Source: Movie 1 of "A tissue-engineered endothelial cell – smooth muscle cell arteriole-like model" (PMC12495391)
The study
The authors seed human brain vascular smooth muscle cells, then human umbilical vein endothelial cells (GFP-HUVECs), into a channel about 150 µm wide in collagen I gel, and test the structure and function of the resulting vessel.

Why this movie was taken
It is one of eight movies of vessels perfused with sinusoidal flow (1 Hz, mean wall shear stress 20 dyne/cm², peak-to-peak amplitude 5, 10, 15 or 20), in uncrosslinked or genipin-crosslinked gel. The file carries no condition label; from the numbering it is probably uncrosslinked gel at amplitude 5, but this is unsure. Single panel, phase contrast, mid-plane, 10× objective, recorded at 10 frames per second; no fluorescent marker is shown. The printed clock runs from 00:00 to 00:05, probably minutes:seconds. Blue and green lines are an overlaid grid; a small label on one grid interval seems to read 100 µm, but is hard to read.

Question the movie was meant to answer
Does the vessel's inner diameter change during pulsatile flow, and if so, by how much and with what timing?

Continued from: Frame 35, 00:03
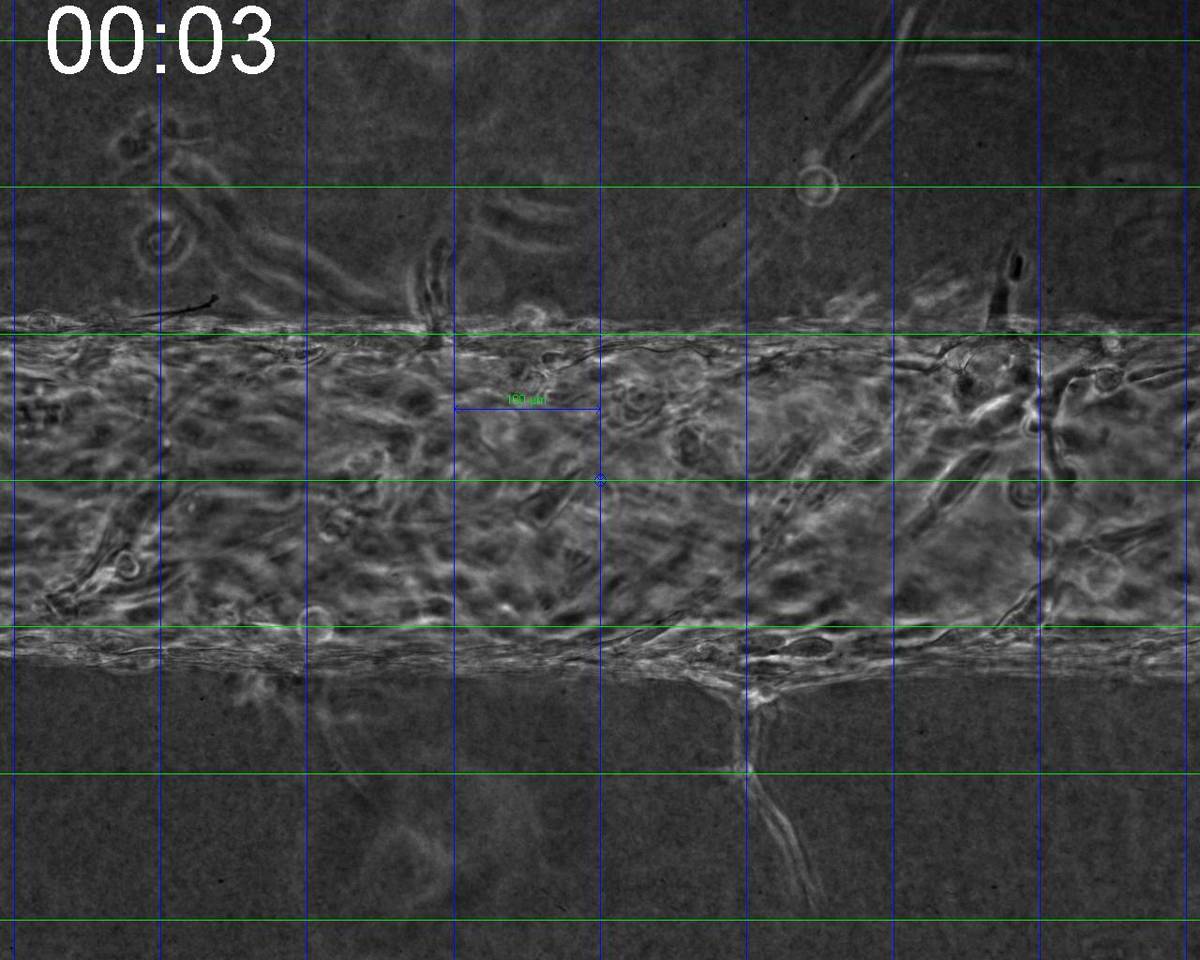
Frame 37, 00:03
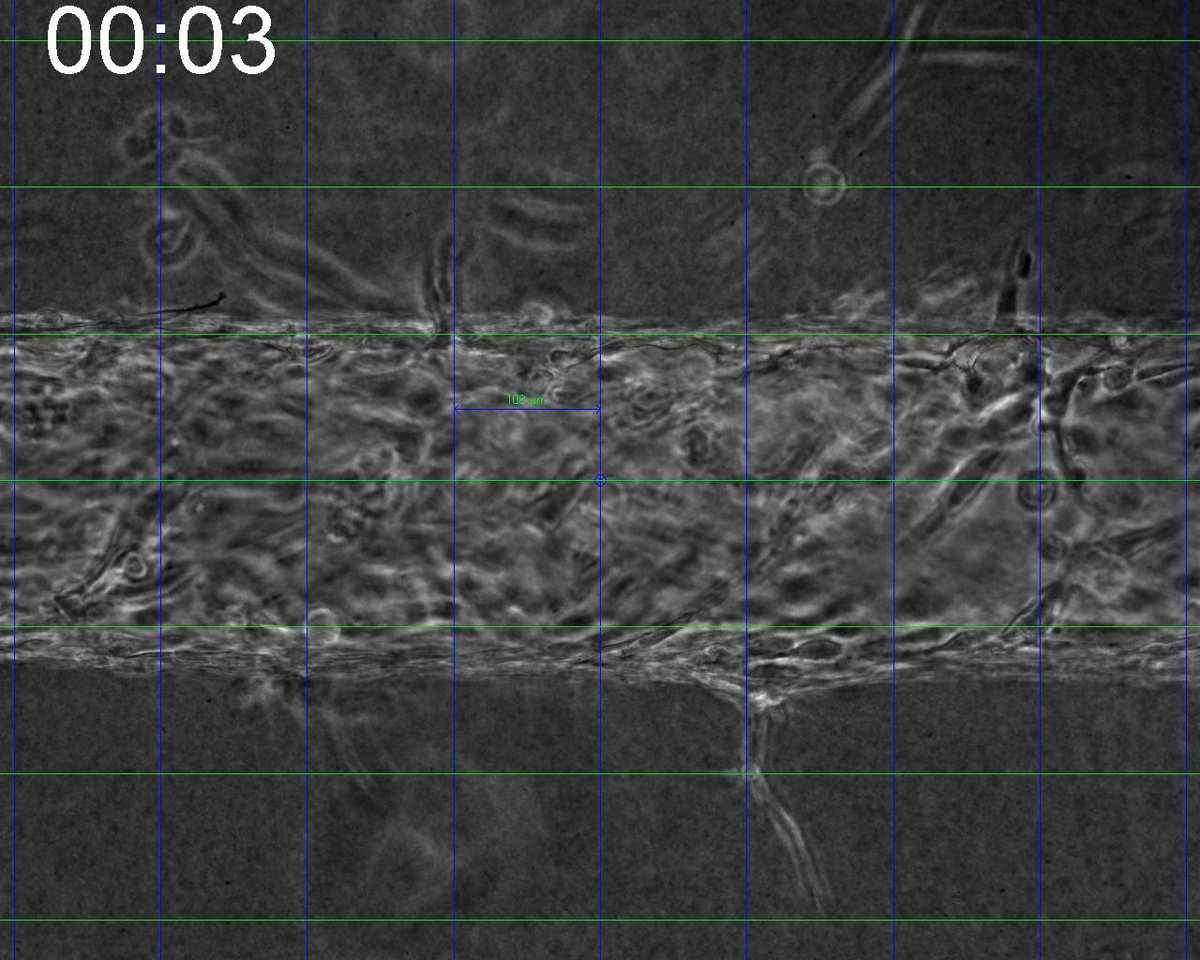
The vessel completes the rising half of its fourth stretch, slowing toward its peak as in the previous pulses. Over about 0.2 s the walls separate by roughly another 4 µm (2%), mostly in the first 0.1 s, bringing this widening to about 15 µm. Equal rises in successive pulses suggest that wall and collagen are in a steady cyclic response, with no visible stiffening, creep or change in muscle tone within these few seconds.

The two walls share this last part of the rise about equally, roughly 1.5–2 µm above and 1.5–3 µm below. The rounded body deep in the upper gel moves outward only about 1 µm, as collagen dilutes the strain. Along the axis, the branch base travels about 5 µm and that body 4–5 µm, so the gel moves mostly as a block, with perhaps slight shear near the wall.

The oval wall cell keeps its outline, and the branch base stays anchored.

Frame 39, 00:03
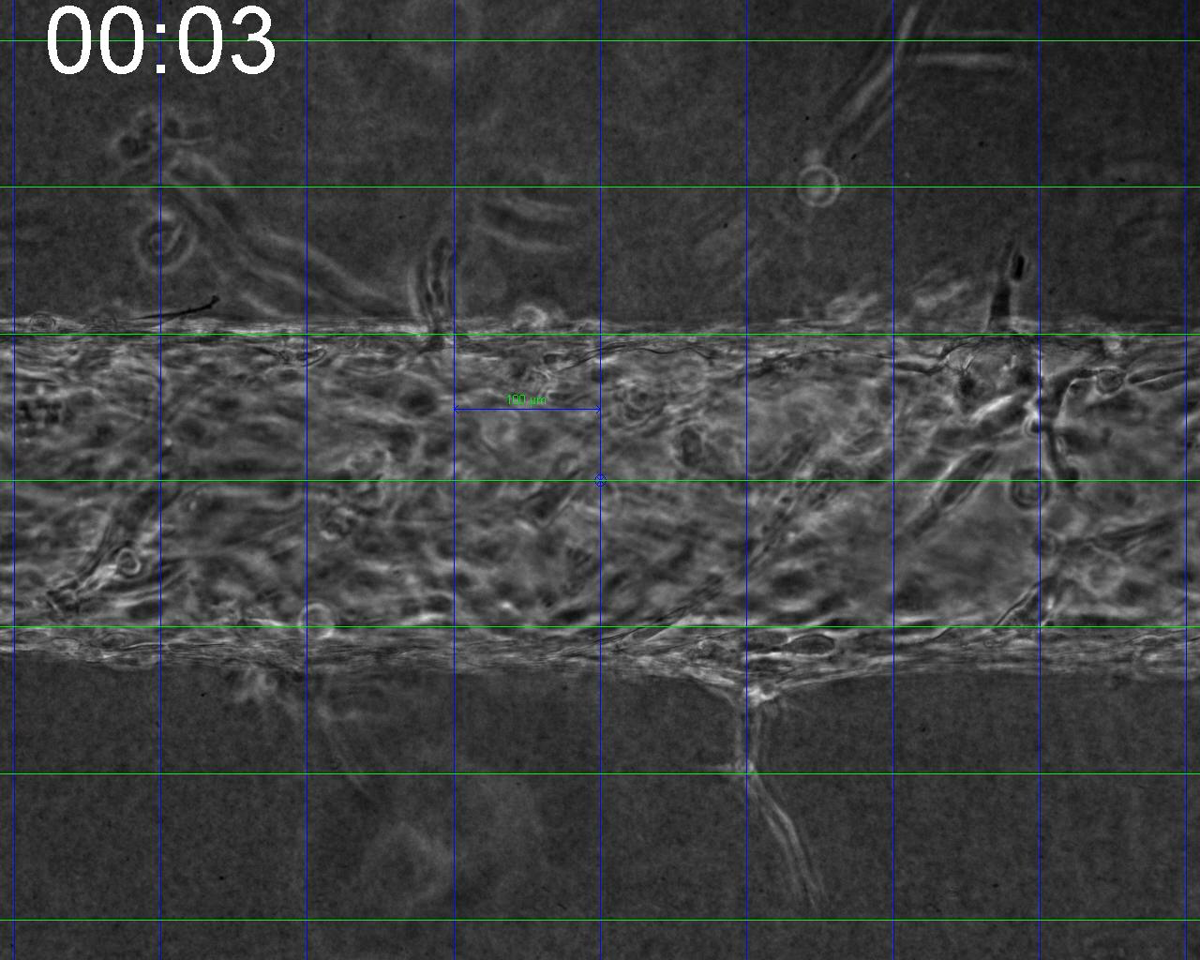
The vessel has passed its fourth peak and recoils, about one drive period after the third peak. Both walls move inward from the start, faster in the second 0.1 s, by roughly 3 µm above and 4–5 µm below, narrowing the lumen by about 7–8 µm (3–4%). The same fall followed the first and second peaks. As pressure probably falls, the stretched collagen and cell layers return stored energy. Four similar reversals favour a passive elastic response, with no visible fatigue or change in muscle tone, though only a few seconds have been sampled.

The matrix again shares the recoil: the lower branch retracts with its wall, while the rounded body deep in the opposite gel moves inward only about 1 µm. The axial slide also reverses, by about 5 µm at the wall and 4 µm at that body, with most of it in the second 0.1 s, so it still trails the radial recoil slightly.

The oval wall cell keeps its outline, and the branch base stays anchored.

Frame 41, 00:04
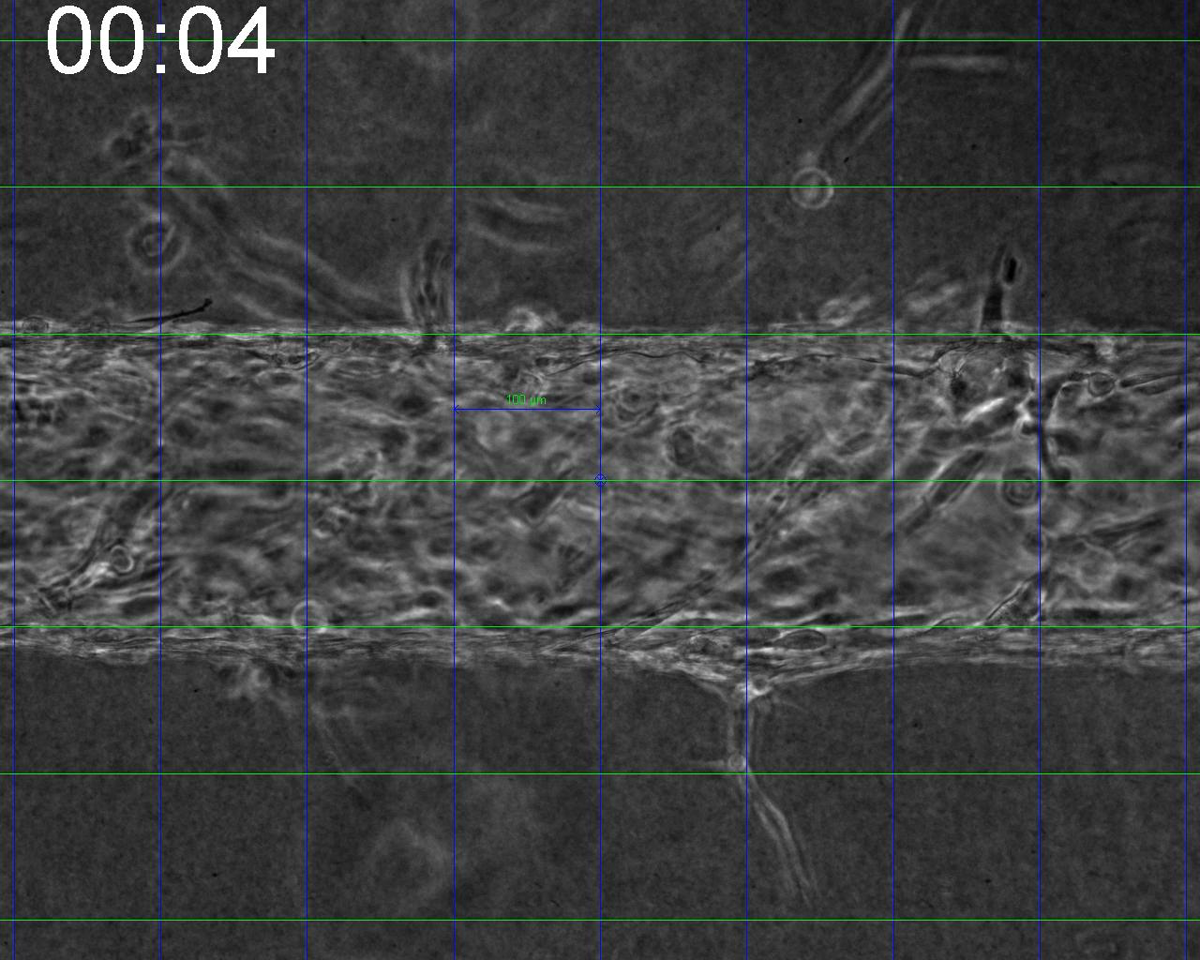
The vessel continues its fourth recoil, probably because pressure is still falling and the stretched collagen and cell layers are returning stored energy. Over about 0.2 s, the upper wall moves inward by roughly 2–3 µm and the lower by 4–5 µm, so the lumen narrows by about 6–7 µm (3%). With the previous step, about 14 of the roughly 15 µm gained in this pulse is recovered, so any creep or loss of tone is still too small to see.

The lower branch retracts with its wall, while the rounded body in the opposite gel moves inward only 1–2 µm. Wall cells slide about 5 µm along the axis and that body about 4 µm. Narrowing and slide are split alike here, about a third in the first half and two-thirds in the second, so in mid-recoil the two motions run together; uneven frame spacing may exaggerate that split.

The oval wall cell and branch base stay attached.

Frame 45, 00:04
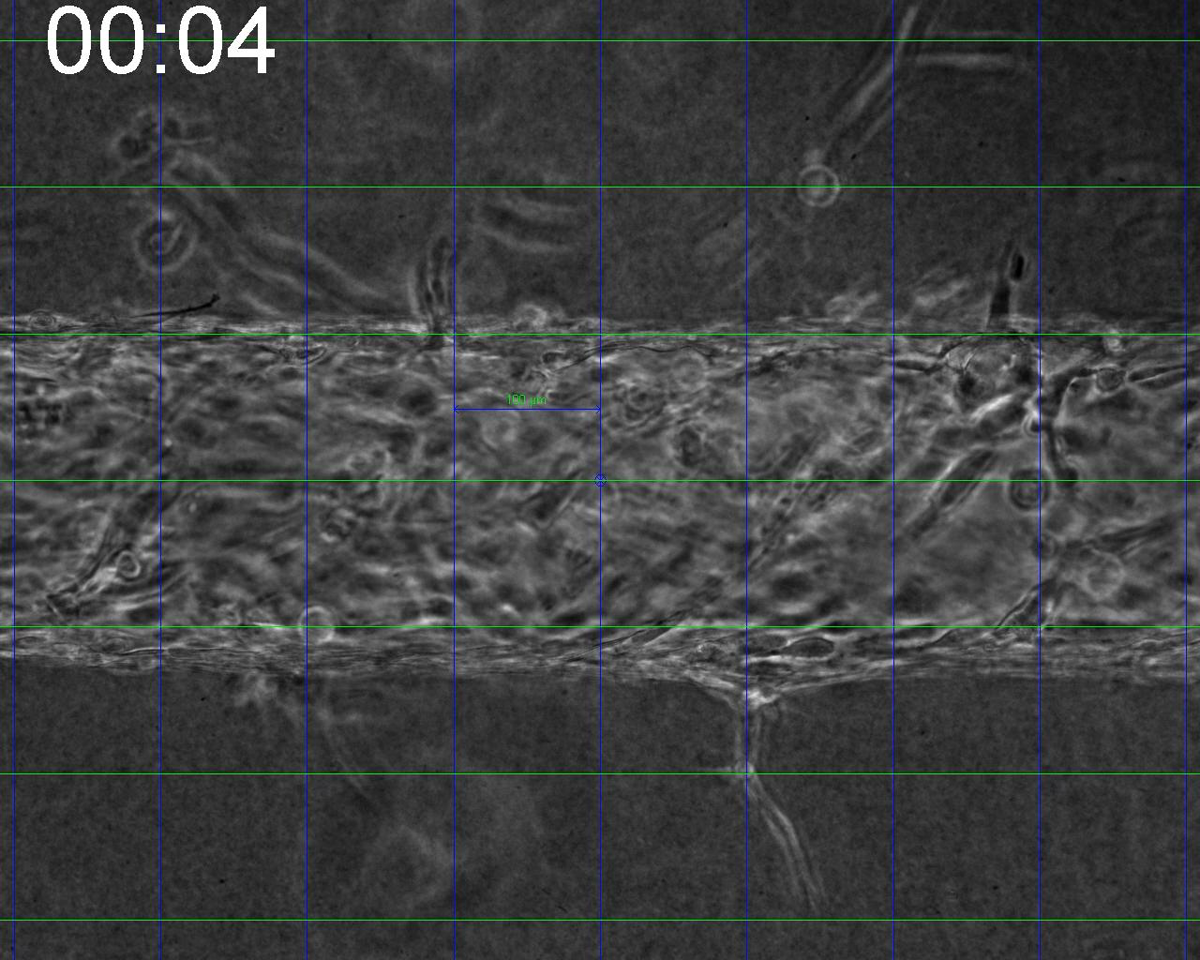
The vessel has bottomed out after its fourth recoil and begins a fifth stretch, again about 1 s after the last, so diameter still follows the 1 Hz drive. The walls narrow by a last 1 µm, turn within about 0.1–0.2 s, then separate through the rest of the interval. The lumen gains roughly 11 µm (5%), close to this phase of earlier pulses. Rising pressure is probably loading wall and collagen elastically again; the similar rise shows no visible stiffening, creep or change in muscle tone.

The lower wall again moves farther (about 6–7 µm, against about 4 µm above), while the rounded body in the upper gel moves outward only 1–2 µm. Most of the axial slide, about 6–7 µm at the wall and 5–6 µm at that body from its turning point, comes late, after the walls have started outward. This repeats the fourth stretch's order, supporting partly separate radial and whole-gel motions.

The oval wall cell keeps its outline, and the branch base stays anchored.

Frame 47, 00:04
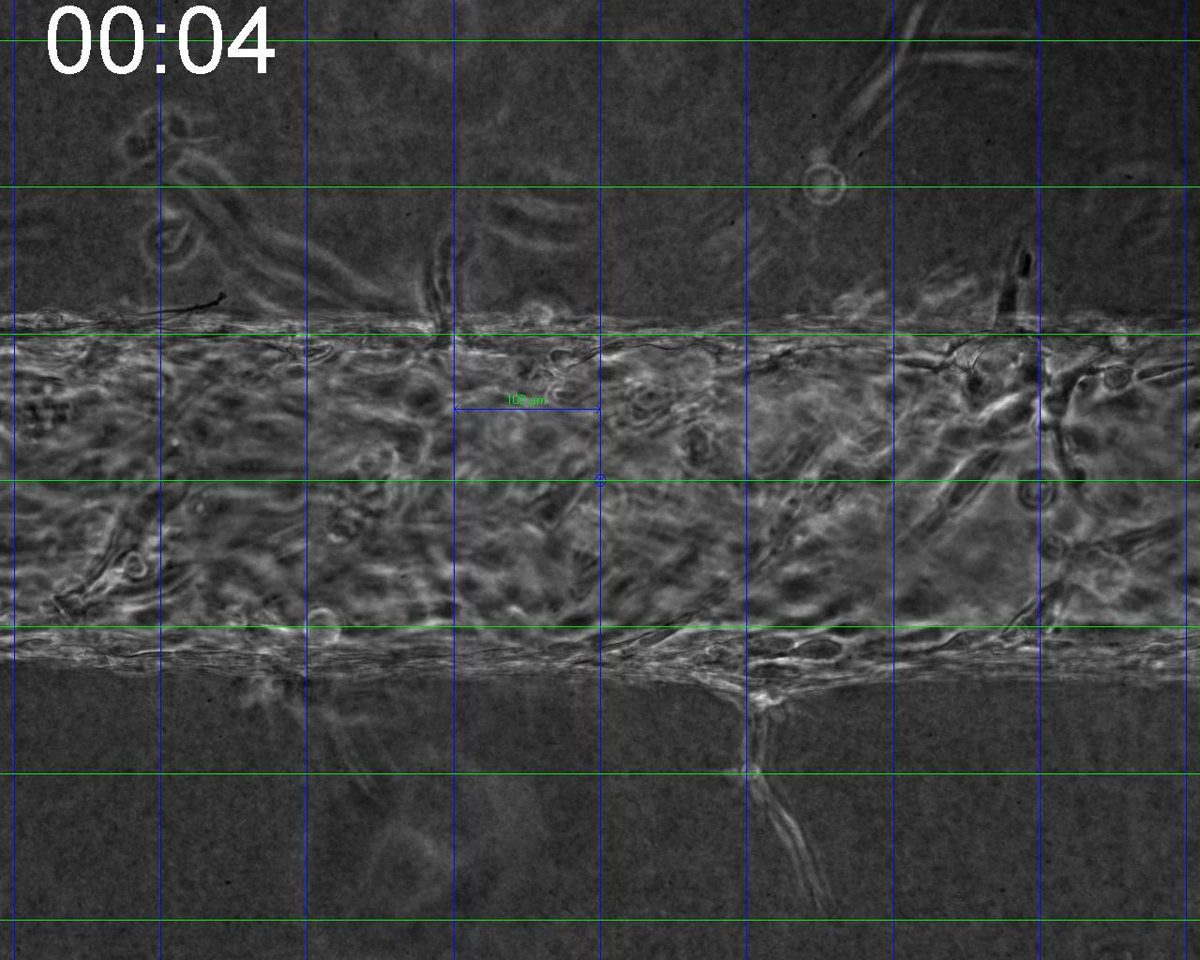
The vessel completes the rising half of its fifth stretch and reaches its peak. Over about 0.2 s the walls separate by roughly another 3 µm (1–2%), all within the first 0.1 s, and then hold, bringing this widening to about 15 µm. The five pulses therefore give nearly equal rises at the same timing, which supports elastic loading of the cell layers and collagen. Progressive stiffening, creep or a change in muscle tone remains too small to see over these few seconds.

The two walls share this last part equally, about 1.5–2 µm each. Along the axis, the oval wall cell and branch base travel about 5 µm, mostly in the first half, and the rounded body in the upper gel about 4 µm. About 1 µm of this slide comes after the walls have stopped separating, so it again lags the widening. Motion of the gel as a block still dominates, with slight shear near the wall possible.

The oval cell keeps its outline, and the branch base stays anchored. The fifth recoil has yet to be shown.

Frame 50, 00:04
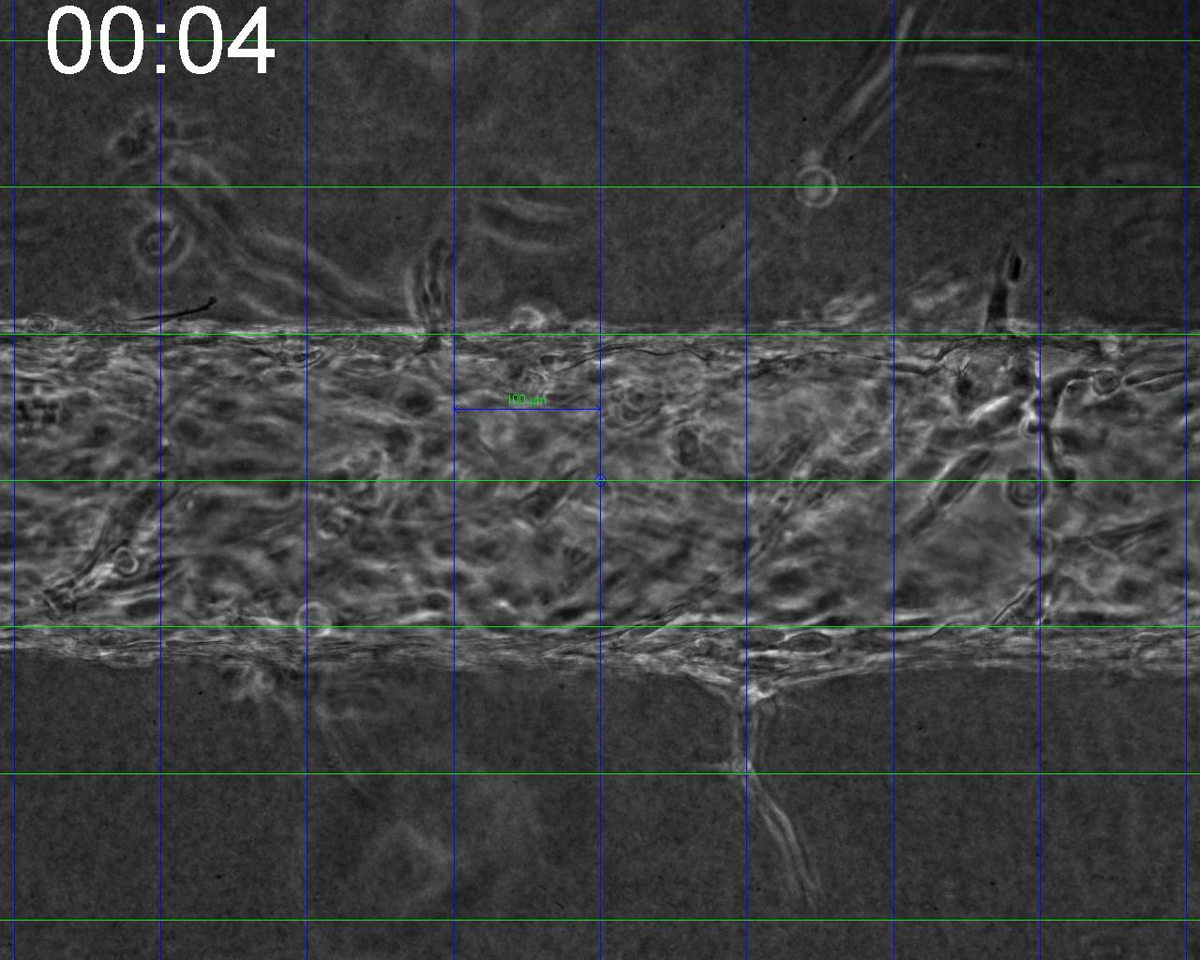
The vessel has passed its fifth peak and recoils, again about one drive period after the last. Over about 0.3 s both walls move inward throughout, by roughly 4 µm above and 5–7 µm below, narrowing the lumen by about 10 µm (5%). That recovers some two-thirds of this pulse's gain, but its full return is not shown here.

Stretched collagen and cell layers are probably returning elastic energy as pressure falls. The rounded body deep in the upper gel moves inward only about 2 µm, so strain still fades with distance. The axial slide also reverses, by about 7–8 µm near the lower wall and 5–6 µm at that body. The oval cell and branch base stay attached.

Five matching peaks show that diameter follows the 1 Hz drive, cycling by about 15 µm, or 7% of the distance between the wall bands, and best explained by passive stretch. Without a pressure trace, lag behind pressure cannot be measured, and this does not test smooth muscle tone.

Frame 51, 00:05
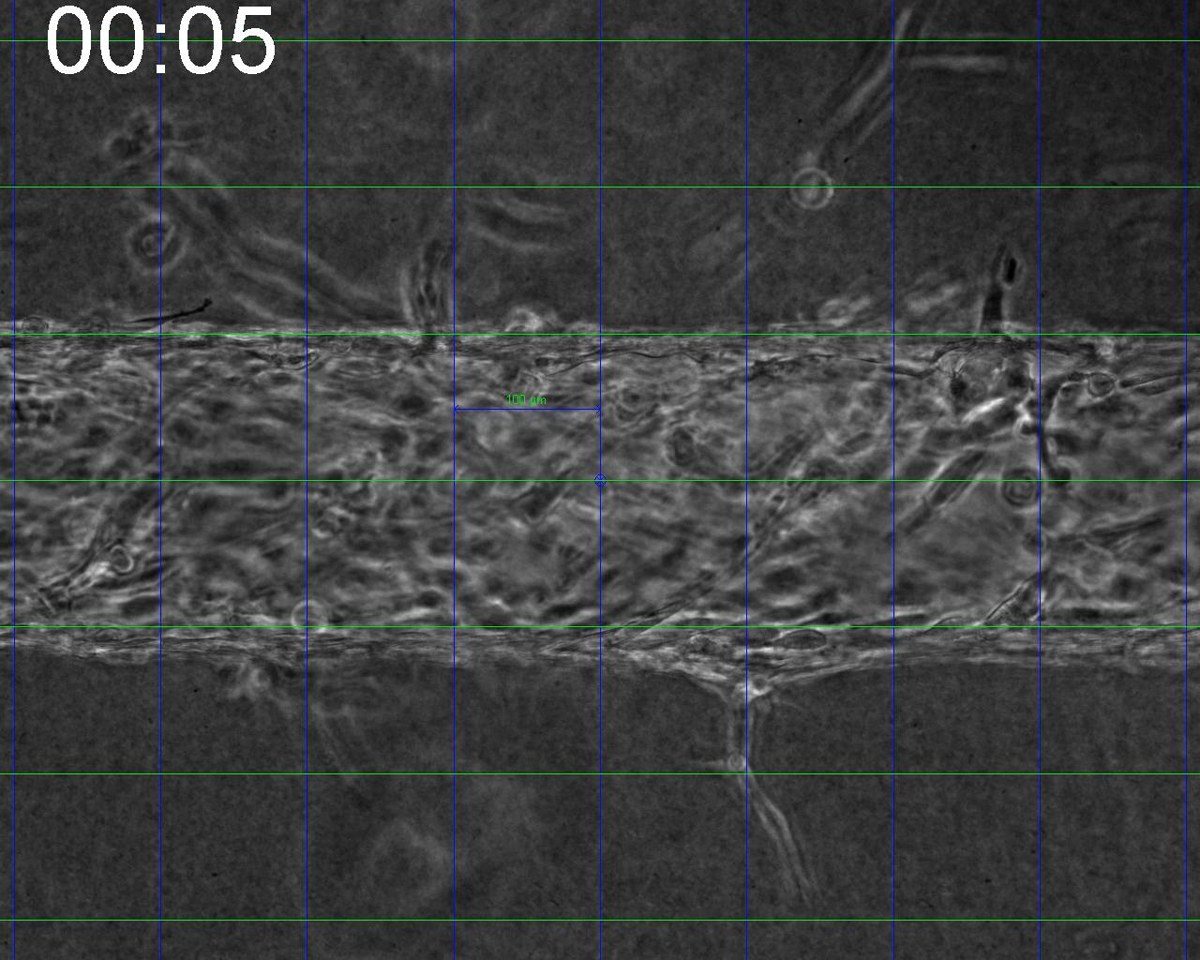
The vessel is completing most of its fifth recoil, the return left open in the last note, probably as pressure falls toward its minimum. Each wall moves inward by roughly 2–3 µm, so the lumen narrows by another 4 µm (2%). With the previous step, about 14 of the roughly 15 µm gained in this pulse is recovered, and the walls are within 1–2 µm of where they stood at the first frame. Stretched collagen and cell layers thus appear to return nearly all of their deformation, with no visible creep or loss of tone over five pulses.

A rounded cell near the vessel midline slides about 4 µm along the axis but only about 0.5 µm sideways, so this recoil is nearly symmetric. The oval wall cell slides about 3 µm and the rounded body deep in the upper gel 2–3 µm, so the tissue moves mostly as a block. The oval cell keeps its outline, and the branch base stays anchored. The turnaround into a sixth stretch is not shown.

